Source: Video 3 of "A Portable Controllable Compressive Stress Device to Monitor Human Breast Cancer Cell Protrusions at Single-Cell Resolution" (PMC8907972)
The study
The authors build a device in which human breast cancer cells lie on a thin, transparent, low-adhesive agarose gel and can be compressed by stacking further gels on top. They use live imaging to study cell shape, membrane protrusions and motility.

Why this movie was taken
It is a control for passive movement, such as drift caused by fluid convection. MDA-MB-231 cells were seeded together with reference polystyrene microbeads (10 µm diameter, 1.05 g/cm3, close to the cells in size and density) on the agarose surface. The text indicates no covering gel, so no compression. Single panel: cells appear in grey transmitted light; the blue spots are presumably the microbeads, though the paper does not state the colour code. The printed clock runs from 00:00:00 to 02:00:00, read as h:min:s; with 121 frames this is about 1 min per frame. Scale bar 50 µm.

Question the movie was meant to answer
How do the positions of cells and beads compare over time, and can any displacement be explained by passive drift?

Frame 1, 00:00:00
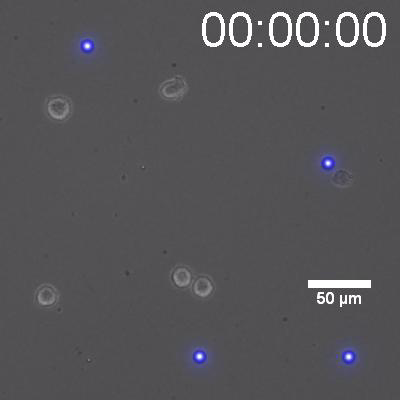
MDA-MB-231 cells, a highly motile, mesenchymal-like human breast cancer line, are resting on agarose, a gel that offers almost nothing for integrins to grip. On adhesive surfaces these cells spread and crawl by pushing out actin-driven protrusions and pulling against focal adhesions. Without that anchorage, actomyosin tension in the cortex tends to round the cell up, and the remaining activity is often blebbing: the membrane bulges under internal pressure where the cortex weakens, then is pulled back as actin and myosin reassemble. Such a cell may change shape vigorously yet travel little, and a loosely held cell could also simply be carried by fluid. The inert beads, similar in size and density, test this: convection should displace beads and cells alike, whereas cell-generated motion should not be shared.

At time zero most of the six cells are round, about 15–20 µm across, with no spread lamella, as expected for weak adhesion; two of them touch. One cell, in the upper middle, is already asymmetric, with a crescent-like body and an irregular bulge on one side, probably a bleb or protrusion. Another, beside one of the four presumed beads, is faint and granular, perhaps unhealthy or at a different focal height. Movement cannot yet be judged.

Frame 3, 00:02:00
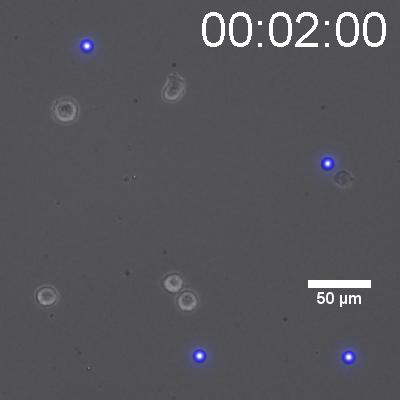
Some cells already move while the beads stay put, so one uniform current carrying everything alike is a poor explanation. In two minutes the touching pair moves about 12 µm as a unit and the round cell at upper left about 6 µm in a clearly different direction, more than 90° away. The lone cell at lower left and all beads shift less than about 1 µm. The pair travels in both minutes and adds a turn of roughly 25° in the second while staying in contact, suggesting unequal or off-centre forces. No protrusion is resolved on these round cells, so any force of their own would have to come from fine protrusions, brief blebs or cortical flow with weak friction on the gel.

The upper-middle cell reshapes from crescent to lumpy, then to elongated with a narrowed, bulging end, yet barely travels. This fits rapid actomyosin-driven blebbing without traction. One caution: beads stuck to the agarose would not report gentle flow.

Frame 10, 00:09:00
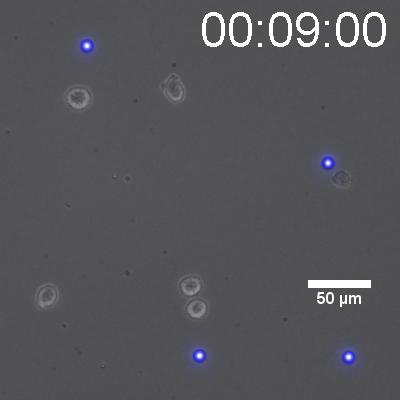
The mobile cells end up displaced in a shared sideways direction, which makes passive transport harder to dismiss, but they mostly get there at different times. The round cell at upper left moves about 14 µm, with a partial reversal on the way, and the touching pair about 11 µm while turning a further 20°. Both gain about 10 µm sideways, yet only around the sixth minute do they make a large step together; near the eighth they move opposite ways. Loose particles give no single direction either. My earlier argument against convection was still too confident: weak, local flow could carry unattached cells past beads stuck to the agarose. The differing timing and perpendicular motions suggest local forces, perhaps cell-generated.

Shape change is clearer evidence of cell activity. The upper-middle cell keeps relocating its bulges around its edge within a minute or two, as expected if cortical actomyosin repeatedly fails and heals, yet it has almost no net displacement. The lone lower-left cell, previously round, becomes teardrop-shaped and then oval, also in place. Its cortex has probably become asymmetric, without effective traction.

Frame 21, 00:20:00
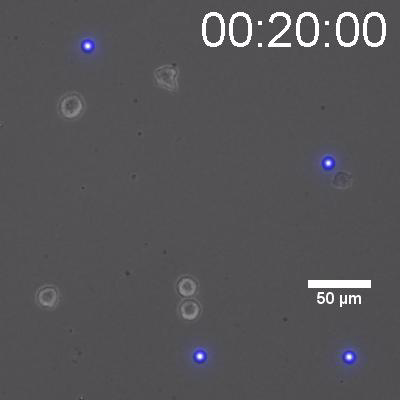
The upper-middle cell now travels while it changes shape, the best evidence so far for cell-driven motion. By 11 minutes it is two-lobed, with its dense body in the leading lobe; it is an oval again at 12, compact and dense at 13, and keeps switching between such forms each minute. The displacement itself, about 10 µm, comes mainly between 12 and 15 minutes, with irregular lobes on the leading side by 17. This suggests amoeboid movement: actomyosin contraction probably squeezes cytoplasm into a protrusion while weak friction limits slipping back. My earlier claim that it lacks traction was too strong. Its final angular outline is less bleb-like and may include actin-rich protrusions, unresolved here.

The upper-left round cell drifts about 8 µm, partly in the opposite direction, so one uniform flow cannot explain both. The pair rocks by about 50° and swings back without separating, with little net travel, as loosely held cells might under fluctuating flow or cortical forces. The lower-left cell alternates between teardrop and rounder shapes in place. Beads move under about 1 µm, but may still be stuck.

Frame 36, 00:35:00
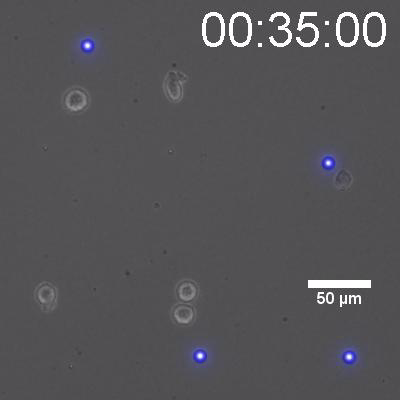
The upper-middle cell gives its advance back: by 24 minutes it has returned almost to where it began, and at 35 it sits within about 3 µm of its starting point. It looks polarised, one end smooth and rounded, the other repeatedly throwing out irregular lobes. At 32 minutes it is a nearly smooth oval, and by 35 a fresh side lobe projects from the lobed end, which trails during this return. Lobes thus form with and without net travel, so blebbing alone is not propulsion; force must also be coupled to the gel, and that seems intermittent. A passive push back cannot be excluded.

The lower-left cell blebs clearly for the first time. At 26–27 minutes a broad blister covers one flank and is gone a minute later; at 31 a round bleb swells from another side, shrinks by 33 and is followed by a larger lobe at 35. The body moves about 6 µm away and then returns, so my "in place" description no longer holds. Blebs in other cells expand in 10–30 s and retract over 1–2 min [PMC4632591], which fits this pace.

The pair keeps rocking while attached, and the upper-left round cell shifts about 6 µm. The faint cell turns about a quarter-turn in place, carrying a granule around its rim; with so little shape change this may be passive. Beads remain within about 1 µm, and exclude stage drift better than convection.

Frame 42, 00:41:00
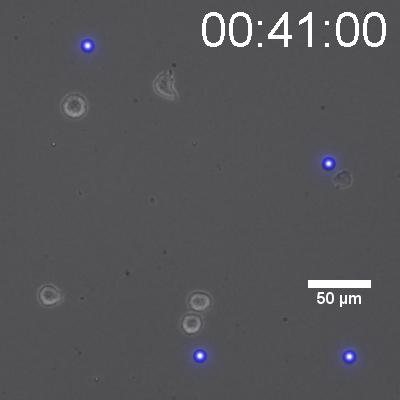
The upper-middle cell is travelling again, and now against the local drift, which strengthens the case for its own propulsion. It advances about 7 µm while a small loose particle nearby drifts about 19 µm in nearly the opposite direction. It alternates between ragged and smooth oval outlines within a minute or two, ending as a half-moon with its smooth convex side leading and a ragged, indented face behind. The lobes are now at the rear, so they may mark contraction and retraction rather than the pushing front I proposed earlier. Cortical flow with weak gel friction is one possible drive.

The lower-left cell draws in its bulge by 38 minutes, then forms another about a quarter-turn around, as a relocating cortical weak spot would.

The touching pair moves some 10–13 µm, mostly after 39 minutes, partly in the particle's direction, so passive carriage is plausible there. Beads stay put, so that drifting particle supports my suspicion that they are stuck.

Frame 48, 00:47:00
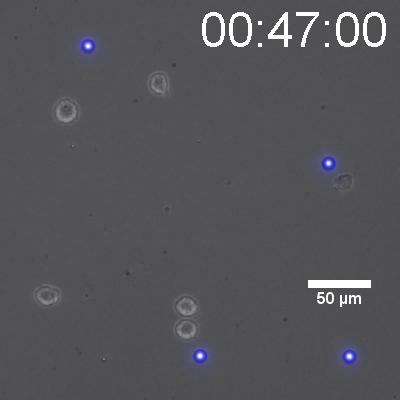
The upper-middle cell appears to run a repeated shape cycle, which fits rhythmic actomyosin contraction. It goes from half-moon to a slanted bean by 42–43 minutes, returns to a half-moon at 44, becomes a bean again, then is compact at 47. It gains about 5 µm, smooth convex side leading, mainly as it compacts, with small slips between. Contraction may draw the rear forward while weak friction holds the front, though a rocking, asymmetric cell could look similar.

The upper-left round cell and the touching pair move about 8 µm in nearly the same direction, while several loose particles drift roughly the opposite way. The pair still rocks and briefly reverses, so their steps are not synchronous. Opposed flow layers at different heights could explain this, as could coincidental propulsion. Moving against particles is therefore weaker proof of propulsion than I claimed at 41 minutes.

The lower-left cell rounds up by 43 minutes, then throws out a distinct bleb at 45 on the flank that bulged before. The bleb is mostly drawn in a minute later, leaving a broad oval with little travel. The cortex there is probably a persistent weak spot that fails, refills with actin and contracts. Beads stay fixed.

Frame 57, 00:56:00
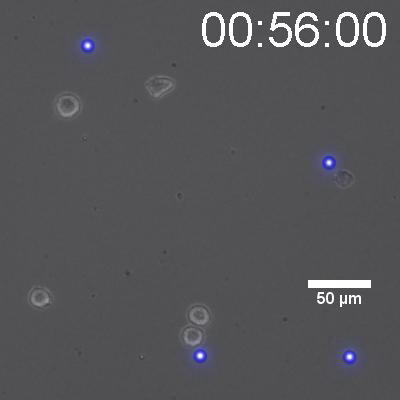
The lower-left cell now makes the clearest case for self-generated motion. A bulge or short tail persists on one flank while the body stays in place; between 54 and 56 minutes it is largely drawn in, and the rounded body sits about 5 µm farther on the opposite side. Rear contraction probably pushed or pulled the body forward over weak friction. Several small particles appear to move mostly the other way, although layered flow remains possible.

The upper-middle cell cycles through bean, teardrop, oval and wedge shapes but gains only about 3 µm, so compaction alone does not propel it, as my 47-minute note might imply. Its contraction probably lacks consistent coupling to the gel.

The pair shifts about 10 µm and turns roughly 15°, sharing a sideways component with particles, so drift may contribute. One particle apparently reverses briefly between 50 and 52 minutes, suggesting unsteady transport if its identity is right. Beads remain fixed and still cannot exclude convection.

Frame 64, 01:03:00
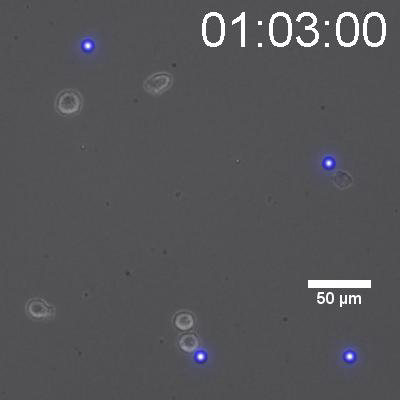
The lower-left cell makes two more steps, and its lobe bears no fixed relation to the direction of travel. Between 56 and 58 minutes the rounded body moves about 5 µm farther away from the small bulge on its flank. Between 58 and 60 it changes course and moves about 8 µm, partly toward the side where the bulge sits. By 62–63 a larger lobe stands out from that flank while the body stays put. Rear contraction, which I favoured at 56 minutes, does not explain the second step; cortical flow, a brief grip near the lobe or a passive push remain possible. Over those same two minutes the upper-left round cell shifts about 5 µm the opposite way, so one uniform flow cannot explain both.

The upper-middle cell advances about 8 µm as it smooths into an oval by 58 minutes, then slips back and sideways while becoming irregular, netting only 3 µm, as expected from weak friction.

The pair swings about 30° beside a bead by 59 minutes, then shifts about 11 µm after 61; the bead hardly responds. By my estimate a free 10 µm bead near the gel should wander a couple of micrometres every minute by thermal motion alone, and these do not, so they are probably held. One small particle reverses direction, so I over-read particles as flow tracers: Brownian motion could explain much of their wandering.

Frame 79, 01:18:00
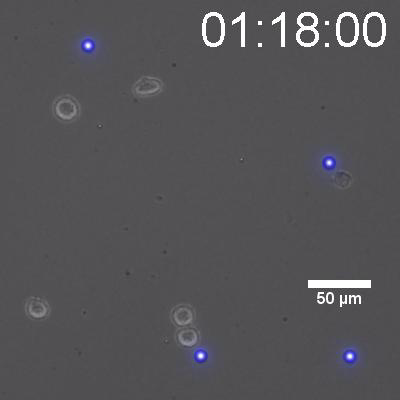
The lower-left cell now blebs on two opposite sides without stepping, so the rear contraction I inferred at 56 minutes is not enough for travel. It draws in its ragged lobe by about 68 minutes. By 71–72 a large lobe swells from the opposite flank and makes the cell dumbbell-shaped; at 73 it is pear-shaped, and by 78 nearly round, yet the body nets only about 2 µm. Actomyosin probably powers these retractions, but travel needs intermittent grip as well.

The touching pair swings about 35° one way by 68 minutes, then about 50° back by 75–76, staying in contact. At 73 minutes the bead beside the lower cell is displaced almost 4 µm away from it, while the other beads stay fixed; within a minute it has sprung most of the way back. A smaller deflection, up to about 1.5 µm, came at 65. The lower cell was at contact distance as it slid past, so it probably pushed the bead, and an elastic tether or gel dent restored it. That bead is restrained rather than rigidly stuck, as I implied.

The upper-middle cell reshapes almost in place until 73 minutes, then travels about 8 µm. The pair and upper-left round cell shift similarly by 76, so shared drift may contribute, although loose particles move in mixed directions.

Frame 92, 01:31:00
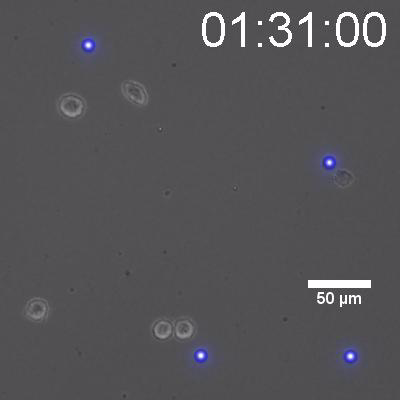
The touching pair makes its largest turn yet, about 75° in one direction, while staying in contact. Most of the turn falls between 82 and 88 minutes, with separate jumps of about 10 µm at 82–84 and 89–91 minutes. The lower cell leaves its neighbouring bead without dragging it, so they are not firmly joined. I applied Brownian motion only to beads and particles, but cells this size could also wander a few micrometres in minutes; so fast a turn is harder to explain thermally, leaving local shear or unequal cortical forces.

The upper-middle cell travels about 10 µm by 82 minutes, slips back about 8 µm, then recovers by 87. During the recovery it is dumbbell-shaped at 85 minutes, a rounded lobe joined to the body by a narrow waist, as if the cortex constricts between them. At 87 and 89 it is a teardrop with a tail and at 88 an oval, with almost no net travel. The tail probably marks a contracting or held end, but it does not by itself move the cell. The upper-left round cell nets about 5 µm roughly the opposite way, against uniform drift.

The lower-left cell becomes angular, then rounds up without net travel. Beads remain fixed.

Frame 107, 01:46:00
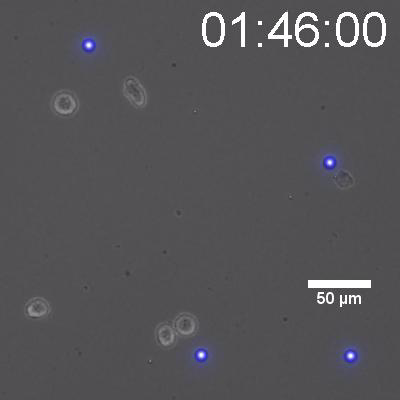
The upper-middle cell keeps contracting and relaxing through these 15 minutes yet nets under 2 µm, so its activity is not being turned into travel. It is mostly a spindle, but shortens into a rounded body with a tail at about 97 and again at 102 minutes, then lengthens. Its long axis swings by up to 45°, nearly upright at 101 minutes and tilted back by 106, while the cell stays in one small area. Its cortex is probably holding an asymmetric tension while grip is lacking; rocking by flow is also possible.

The touching pair tilts about 30° by 98–99 minutes, then swings back over 50°, mostly between 101 and 104, without separating. By 106 one partner, until now round, is oval. This may be active cortical contraction, or the cell tipping.

The lower-left cell throws small, short-lived blebs: one on its flank at 92–93 minutes, and a neat round one elsewhere on its edge at 97 that has flattened a minute later. Otherwise it passes from round to bell-shaped to oval in place. The upper-left cell jumps about 7 µm between 94 and 96 minutes and later returns. One particle meanwhile travels about 40 µm between 94 and 101, but neither the mobile cells nor the fixed beads follow, which weakens bulk drift as the common cause.

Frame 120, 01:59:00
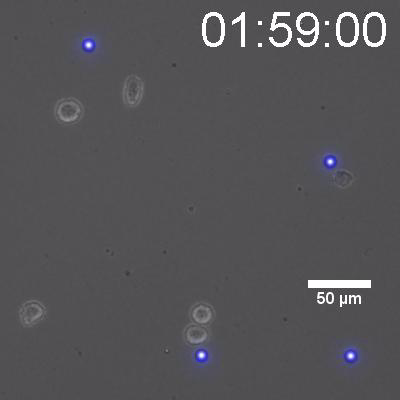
The upper-middle cell runs a fast shape cycle almost on the spot. It is a rounded body with a tail at 107, 109, 112, 114, 116 and 118 minutes, and elongated between, so it shortens and lengthens about every two minutes. Its centre shuttles a few micrometres each time and the moves cancel, netting about 2 µm. Rhythmic cortical contraction without effective grip is the likeliest cause; with one view a minute, the true rhythm could be faster.

The touching pair makes its largest net shift here, about 19 µm with a turn of roughly 45°, and part of it may be passive. Most comes after 115 minutes as two steps of 10–12 µm in different directions, following a swing back of about 20°. In the second step, the upper-left round cell and the lower-left cell each move about 6 µm, with a shared component toward the lower edge. One small particle follows but another does not; a local current or coincidence could both fit. As the lower partner swings close at 119 minutes, the bead below it is deflected 1–2 µm, probably by another push, while the other beads do not move.

The lower-left cell's final shift is toward its newly formed lobe, so here a lobe leads rather than trails.

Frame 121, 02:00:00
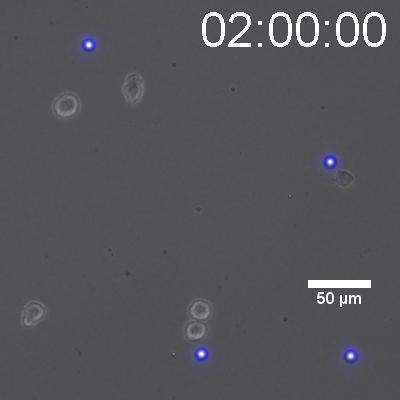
The upper-left cell and the touching pair back up together, undoing part of their shared downward shift at 119 minutes, as unsteady local flow might make loosely held cells do. In this minute the upper-left cell moves about 4.5 µm, the pair about 3 µm and the upper-middle cell about 2.5 µm in a similar direction. The lower-left cell does not follow, and three particles drift about 4–6 µm mostly sideways, so no single uniform current fits.

Cell-driven shape change continues alongside. The upper-middle cell broadens from a smooth oval into an angular one with a ragged end, and the lower-left cell sharpens into a teardrop with about 1 µm of travel, both probably cortical contraction with poor grip.

The bead below the pair springs back by 1–2 µm as the pair withdraws, as it would if the lower cell had been pressing it against an elastic hold; the other three stay fixed. The cells clearly outmove the beads, ruling out stage drift, but restrained beads cannot prove that every displacement is active.

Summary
On agarose that gives integrins almost no grip, MDA-MB-231 cells stay rounded or compact. Their activity probably comes from a contractile actomyosin cortex: where it weakens the surface bulges, and where it recovers the lobe is drawn in, here often within a minute or two, as for blebs in other cells [PMC4632591]. This becomes travel only when force is coupled to the gel. The upper-middle cell advanced about 10 µm at 12–15 minutes but lost it again by 24; it later gained some 20 µm between 56 and 91 minutes, mostly at 73–82. From then on it stayed in one small area, switching between rounded-with-tail and elongated forms, about every two minutes near the end. It finished about 32 µm from its start. The lower-left cell formed clear blebs at 27, 31, 45, 72 and 97 minutes, stepped at 54–60, and ended about 18 µm away as a teardrop; its lobes neither consistently led nor trailed. The upper-left cell stayed round and, after an early excursion, wandered within a few micrometres of one spot, netting about 7 µm. The touching pair never separated, rocked, turned about 75° between 78 and 91 minutes, and netted about 30 µm. All four beads crept about 2 µm together, probably with the gel or stage.

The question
The movie answers it partly. Four cells or groups outmove the beads: about 32, 30, 18 and 7 µm against 2 µm. Common drift explains only that small shared part. Minute by minute, the steps of different cells are essentially uncorrelated over the two hours; a fluctuating current carrying all of them by even 1 µm per minute should have shown, while their own steps are 2–4 µm. The few joint moves, such as 119–120 minutes, are therefore compatible with coincidence. This argues strongly against uniform flow, but not against small local currents. The beads barely wander, although free ones should move a couple of micrometres a minute thermally, so they are probably held and are poor flow sensors. Thermal motion could also supply part of the steps of the featureless round cells. Autonomy is best supported in the upper-middle and lower-left cells, whose repeated shape changes passive transport would not readily produce; even there, activity is surer than self-propulsion.

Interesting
First, the faint granular cell hardly travels, like the beads, but it is not motionless: between about 27 and 51 minutes a granule on its rim is carried roughly half-way round as the cell turns in place. It may be dead or dying and rotated passively, since thermal rotation of this size is plausible; confidence is low. A viability dye, with fixed or blebbistatin-treated cells as non-contractile controls, would test this.

Second, the pair swings repeatedly yet stays in contact. Its cells look slightly smaller than the upper-left cell, so they could be recent sisters, or adherent neighbours. Persistent contact is certain, its cause is not. Earlier imaging for division, plus adhesion or midbody markers, would separate these.

Third, the bead below the pair is the only one that jumps by more than 1 µm, mostly when the lower cell is close: almost 4 µm at 73 minutes, and less at about 55, 58, 65 and 119. At 73 and 119 it was largely back a minute later. A cell probably pushes an elastically held bead; I am confident of the displacement, moderately so of its cause. Faster imaging with an optical trap could measure that tether, and embedded gel markers could reveal traction. Passivated beads would provide a freer flow control.

